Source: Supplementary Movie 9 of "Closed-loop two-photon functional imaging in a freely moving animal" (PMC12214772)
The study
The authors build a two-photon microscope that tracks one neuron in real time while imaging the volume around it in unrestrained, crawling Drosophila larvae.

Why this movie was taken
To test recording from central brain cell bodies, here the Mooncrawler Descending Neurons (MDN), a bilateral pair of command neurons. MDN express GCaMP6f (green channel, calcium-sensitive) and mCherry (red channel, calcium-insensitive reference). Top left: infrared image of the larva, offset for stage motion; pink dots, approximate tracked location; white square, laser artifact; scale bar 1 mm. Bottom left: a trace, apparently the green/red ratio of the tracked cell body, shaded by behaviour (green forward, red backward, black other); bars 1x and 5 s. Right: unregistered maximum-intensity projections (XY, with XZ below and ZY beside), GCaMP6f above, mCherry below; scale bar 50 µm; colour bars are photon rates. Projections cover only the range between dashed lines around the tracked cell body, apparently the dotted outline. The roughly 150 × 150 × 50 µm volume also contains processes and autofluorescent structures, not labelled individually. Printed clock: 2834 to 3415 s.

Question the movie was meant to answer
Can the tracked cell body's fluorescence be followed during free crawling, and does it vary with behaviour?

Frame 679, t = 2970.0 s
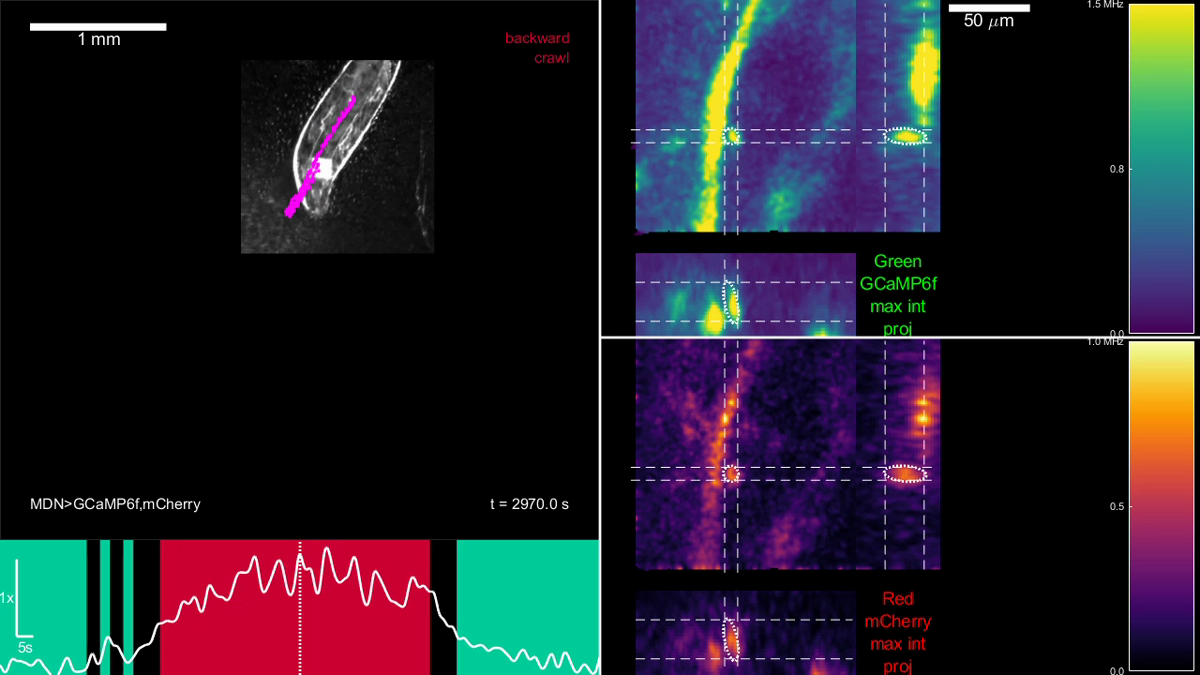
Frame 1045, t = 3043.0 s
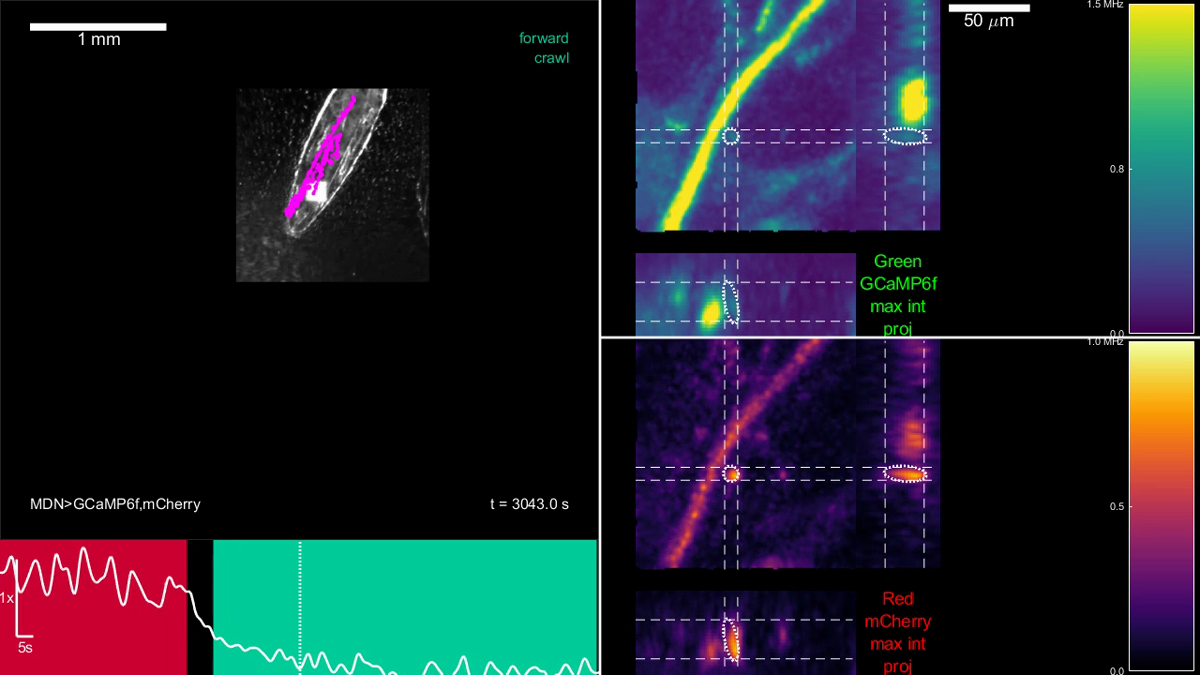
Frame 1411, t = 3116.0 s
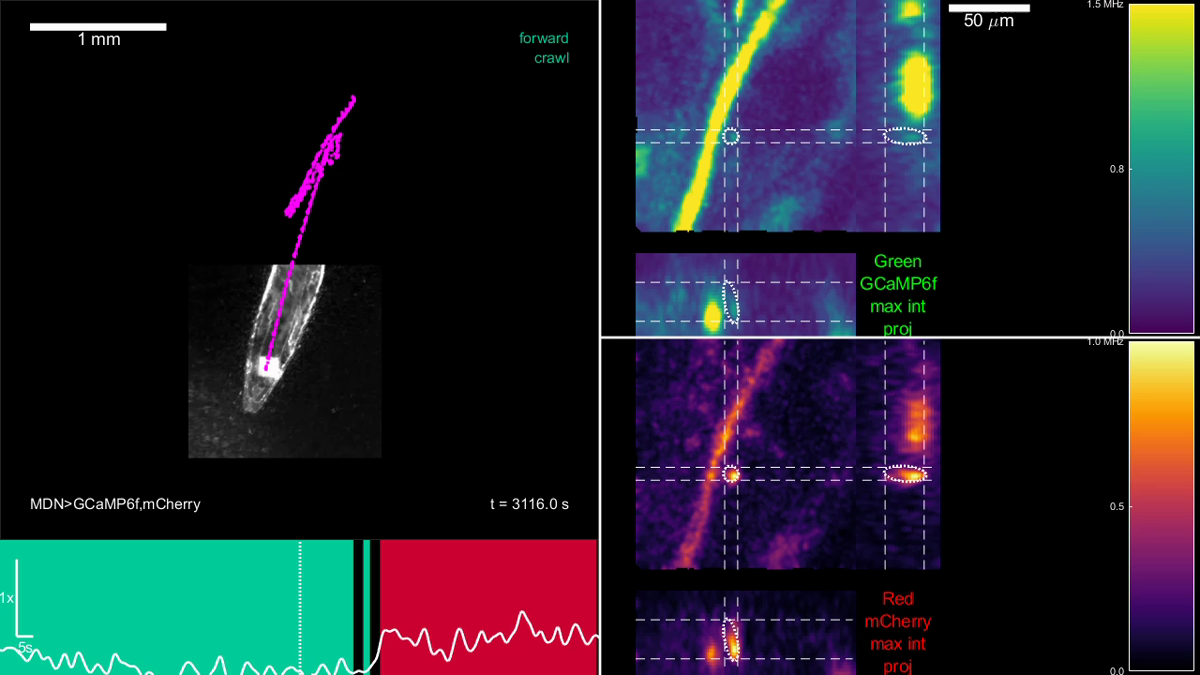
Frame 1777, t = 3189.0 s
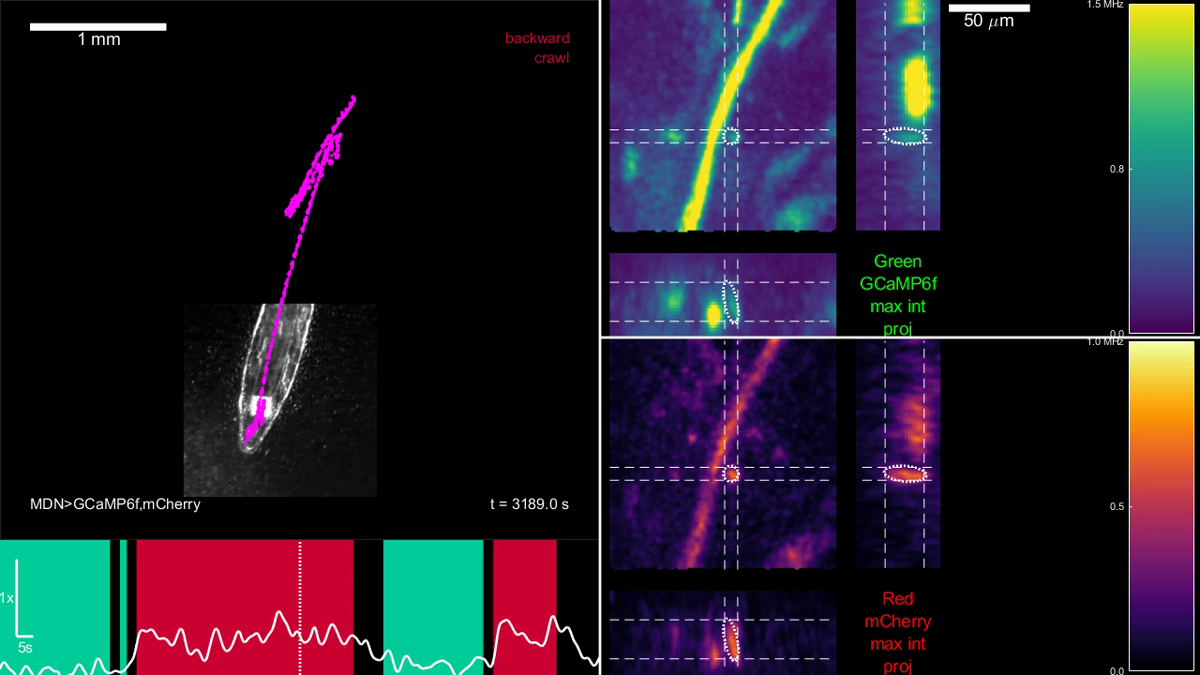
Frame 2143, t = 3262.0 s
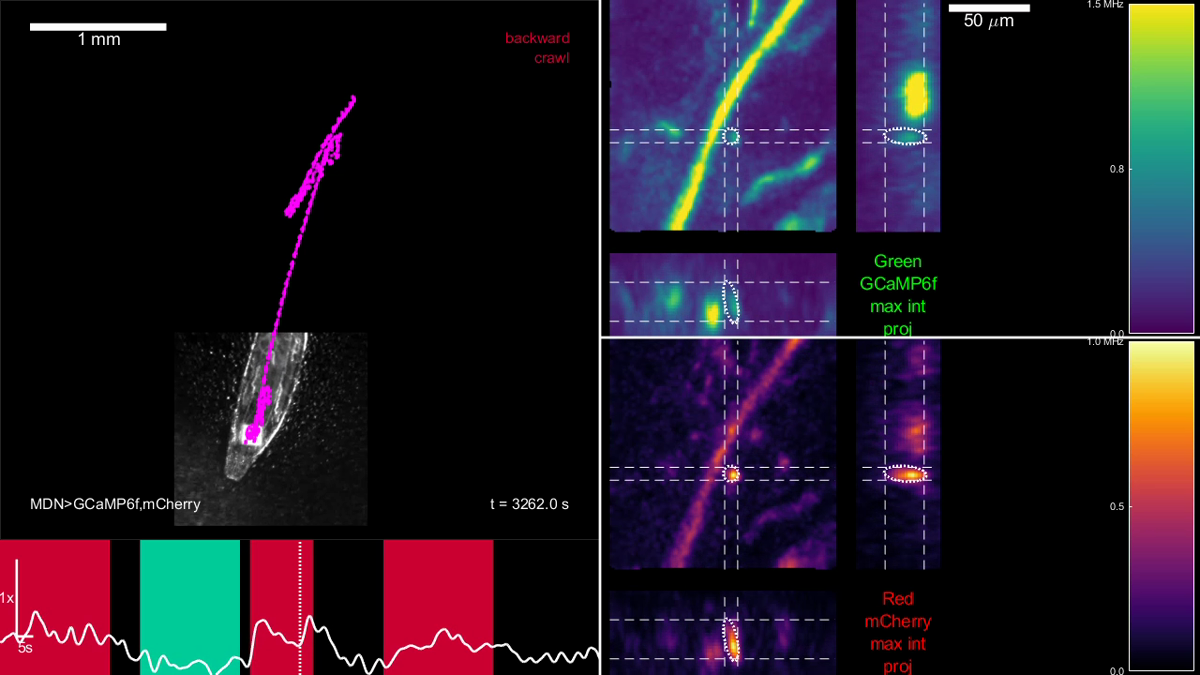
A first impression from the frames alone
Calcium crests follow contractions within retreats but not similar pulls in pauses: possible state-gated feedback onto MDN. Seen: in the first retreat the brain moves back in steps about 7 s apart, and most ratio crests come 1 to 3 s after a step. Crests also follow pulls in the third (about 3265 s), fourth (about 3305 s) and sixth (about 3406 s) retreats. Similar pulls in pauses (3271, 3327, 3340, 3347 s) bring no comparable crest, and neither does the strong pull late in the fifth retreat (3375 to 3378 s). Inference: a command neuron that only starts backward waves would be expected to peak before them. Peaks after the step suggest ascending motor or proprioceptive feedback that reaches MDN only in a backward state. Alternatives are GCaMP6f lag after a command pulse, since the brain moves late in the wave, and imperfect motion correction that scales with GCaMP6f brightness. The first-retreat ripples fall within the range of the GFP control's fluctuations, so artifact is not excluded.

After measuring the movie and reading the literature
Stride-locked brain ripple also appears with inert GFP
In one of several retreats, a backward-command neuron's signal rises after all 10 backward pulls, but a control larva with a calcium-insensitive dye shows an equal rise after 13 of 14 pulls, so the ripple cannot be read as feedback onto the neuron.

When a larva crawls backward its brain is pulled tailward once per wave. The first reader saw MDN's ratio crest after these pulls in retreats but not after similar pulls in pauses, and proposed feedback reaching the neuron only in a backward state.

The first half is right for one bout. In the first retreat all 10 pulls are followed by a rise: trough 1 s before, crest 2.5 s after, 13% peak to trough, robust to jitter width and to dropping any pull. It does not generalise. In the second retreat, with pulls at least as large, 4 of 6 rise and nothing is locked (p=0.43-0.74). Later retreats give two clear crests (3263, 3302 s) and two failures (3317, 3375 s).

The pause contrast is weak. Four of six pause pulls also rise slightly, they are about half as large as those in later retreats, and the lowest value is the decay of an earlier crest. Later retreats and pauses do not differ (p=0.49). A size-matched test cannot be run here, so gating is not shown.

The reader named a refuting test: the same ripple in the GFP control. It is there. In the MDN>GFP larva, which cannot report calcium, 13 of 14 backward pulls are followed by a ratio rise of the same size (about 12%; p=0.79 against retreat 1), and backward speed predicts the ratio 3 s later. Forward steps give nothing in either larva. Supplementary Fig. S4 shows stride-locked GFP ratio swings of roughly 10-20% in other neurons.

Some measurements go the other way. In GFP the crest comes about 2 s later, with red falling (12 of 14). In retreat 1 red dips early but then rises (8 of 10) while green rises more (9 of 10, +10.6%); the channels differ between larvae (red p=0.003, green p=0.043). GFP locking is weaker in subsets (p=0.07-0.10). The control is one animal, brighter and unmatched. So the control shows that such a ripple can arise without calcium; it does not prove that this one did. The optical cause is untested, and oesophagus leakage into green remains possible.

The source paper plots the traces in Fig. 5 but tests only bout averages in the passages read, and warns of the moving autofluorescent structure. The nearest paper opened, PMC10303936, asked about crawl modulation and reported MDN elevated without modulation in backward crawling.

Verdict: a ripple confirmed in 1 of 2 long retreats of one larva, most likely a motion artefact. Feedback and state gating are not supported; a small real modulation is not excluded.

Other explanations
1. Real per-stride MDN command pulses seen with GCaMP6f lag. For: green up in 9 of 10 retreat-1 pulls, more than in GFP (p=0.043); the ratio begins to rise before the pull (trough -1 s; smoothing may contribute). Against: red also rises in 8 of 10 at that lag; no locking in retreat 2; equal ratio swing in GFP; an earlier study saw no modulation (PMC10303936). About 17%.

2. State-gated ascending or proprioceptive feedback, the reader's reading. For: 10 of 10 rises in retreat 1. Against: 4 of 6 in retreat 2, the same count as in pauses; 13 of 14 in GFP; later retreats vs pauses p=0.49. About 6%.

3. Autofluorescent oesophagus leaking into the cell region with each pull. In retreat 2 green is +19.5% (6 of 6 up) but +1% after background subtraction; the paper discusses this risk. It could account for the green excess in retreat 1 and would not show in bright GFP. Counted within the artefact explanation; not tested separately.

4. Chance alignment in a slow trace (95% of power below 0.2 Hz). Enough for the isolated later crests (p=0.19-0.47), not for retreat 1. About 12%, counting that retreat 1 was picked by eye.

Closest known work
Nearest: PMC10303936 (opened, passages). MDN>GCaMP7f;mCherry in freely crawling larvae. Same neuron and same question, including modulation with crawling; reports MDN 'elevated without modulation during backward crawling' in one larva and the same pattern in four more, and no modulation in MDN>GFP. Its other controls fluctuated by about 20%. Differs: no ripple reported in either genotype. What is left as new is only that this movie's displayed ratio ripples in one retreat, and that its GFP control does too.

PMC6097840 (opened, passages): MDN triggers backward waves and is more active in backward crawling; no stride-resolved MDN trace in the passages read.

PMC6197219 (opened, passages): adult MDN axons active around backward walking; order unresolved because of indicator decay.

PMC12214772 (source, opened): bout-level increase.

PMC7605633, PMC8298091, PMC7710706: appeared in searches, not opened.

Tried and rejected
The first square detectors lost the laser spot under the magenta track and were replaced by a masked, position-constrained fit checked by overlays. Forward steps as an internal test show no locking in GCaMP (47 steps, 3.2%, p=0.59) or GFP (51 steps, 3.3%, p=0.56). Pull size does not predict the ratio step (Spearman -0.13, p=0.52). My first idea that a red dip alone makes the crest in both larvae was rejected: in retreat 1 red has recovered by crest time. Panel intensities come from inverted colour maps at 1 or 0.8 s sampling and clip in GFP green; the trace clips at the bottom in forward crawling. P values are not corrected for the number of tests.

